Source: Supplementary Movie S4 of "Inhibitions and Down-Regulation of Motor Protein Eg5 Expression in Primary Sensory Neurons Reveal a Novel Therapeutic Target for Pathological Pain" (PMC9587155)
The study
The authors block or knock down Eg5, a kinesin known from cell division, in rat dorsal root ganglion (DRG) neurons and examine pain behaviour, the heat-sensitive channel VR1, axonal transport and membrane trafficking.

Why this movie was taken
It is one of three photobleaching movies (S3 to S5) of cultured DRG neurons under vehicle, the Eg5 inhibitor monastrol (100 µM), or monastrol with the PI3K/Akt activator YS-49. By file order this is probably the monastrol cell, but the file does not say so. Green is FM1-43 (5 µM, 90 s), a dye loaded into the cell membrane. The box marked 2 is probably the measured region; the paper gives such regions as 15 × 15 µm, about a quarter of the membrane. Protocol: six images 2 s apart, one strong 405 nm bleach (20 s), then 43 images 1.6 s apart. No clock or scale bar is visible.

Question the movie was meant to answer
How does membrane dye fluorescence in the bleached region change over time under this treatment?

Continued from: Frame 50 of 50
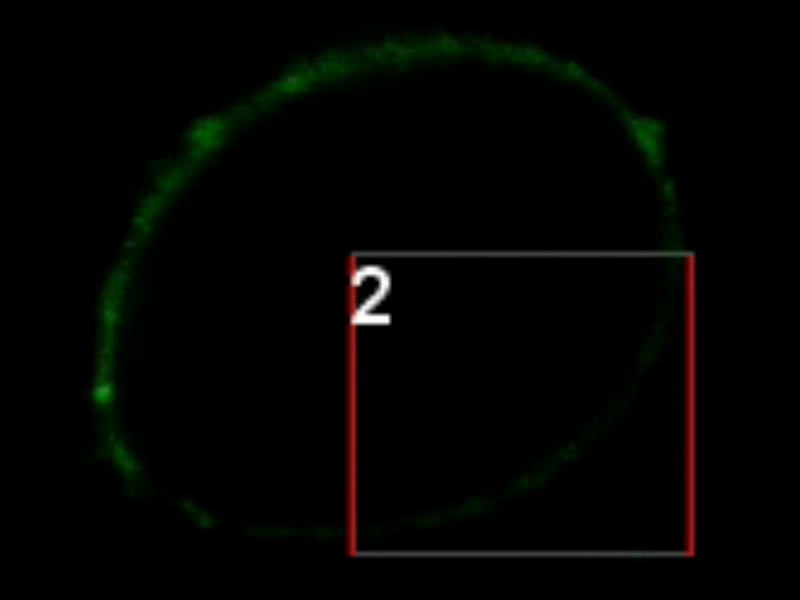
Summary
The neuron's plasma membrane is a fluid bilayer that vesicle fusion enlarges and endocytosis trims. FM1-43 in its outer leaflet reports where stained membrane lies and, after bleaching, how working dye returns. For about 10 s of baseline (frames 1–6), the rim, its knots and the boxed membrane held their structure while the stain faded by roughly 5–9%. After the 20 s bleach, about 14% of boxed fluorescence remained (frame 7), on the same course, so dye rather than membrane had been lost. Over the next 10 s (to frame 13) it climbed to about 23%, well above image noise. It then crept to about 27–28% by frames 31–37 and stayed there until frame 50, nearly 70 s after the first post-bleach image. The unbleached rim faded to about 71% of baseline while its knots held position, and no dye uptake was detectable inside. Recovery did not lead from the box edges, so free lateral diffusion is an unlikely main source. Partial reversal of a dark dye state probably explains much of the early rise, with stained-vesicle delivery or slow lateral exchange as possible contributors. No fusion events were visible, although unstained vesicles could have fused unseen. All times come from the protocol.

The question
Boxed FM1-43 fluorescence falls slightly before the bleach (frames 1–6), drops to about 14% (frame 7), rises within 10 s to about 23% (frame 13), and levels off near 27% (frames 31–50). Relative to the fading unbleached rim, it goes from about 16% to about 38%. These values are approximate because the display cuts faint signal to black. The treatment is inferred from file order. In the companion movie that by the same reasoning is the vehicle cell, the boxed rim goes from about 21% to about 50% of baseline, so recovery is larger there. That direction fits less recovery under monastrol, but it is one cell each, with a shallower bleach in the companion; the third cell also recovers little (to about 12%) but shifts during recording. The movies therefore cannot show that Eg5 limits recovery, nor separate vesicle delivery from dye photophysics.

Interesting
First, the paired baseline spots return at their original sites with about their original contrast (frames 10–50), while the spot near the box's lower edge does not. Some fixed folds or clusters apparently survive bleaching and regain signal in proportion to their membrane. Confidence is fairly high for the paired spots, low for what they are; correlative electron microscopy would test this.

Second, the knots outside the box persist from frame 1 to frame 50, so they are probably folds, contacts with other cells or anchored vesicle clusters rather than pools of free dye. Confidence is high that they persist, low on their identity. Bleaching one knot would show whether dye exchanges through it, and a glial marker would reveal satellite-cell contacts.

Third, the bleach boundary at the box's lower edge is still sharp at frame 50, with about 14% of baseline left some 1 µm inside and about 70–80% some 1 µm outside, while the middle of the arc recovers better. This suggests hindered lateral movement and a source of signal other than the edges. Confidence is moderate, because the adjoining membrane is dim and may be tilted or shielded. Bleaching a whole cell, where any return must be photophysical or come from inside or the bath, and bleaching spots of several sizes would test it.

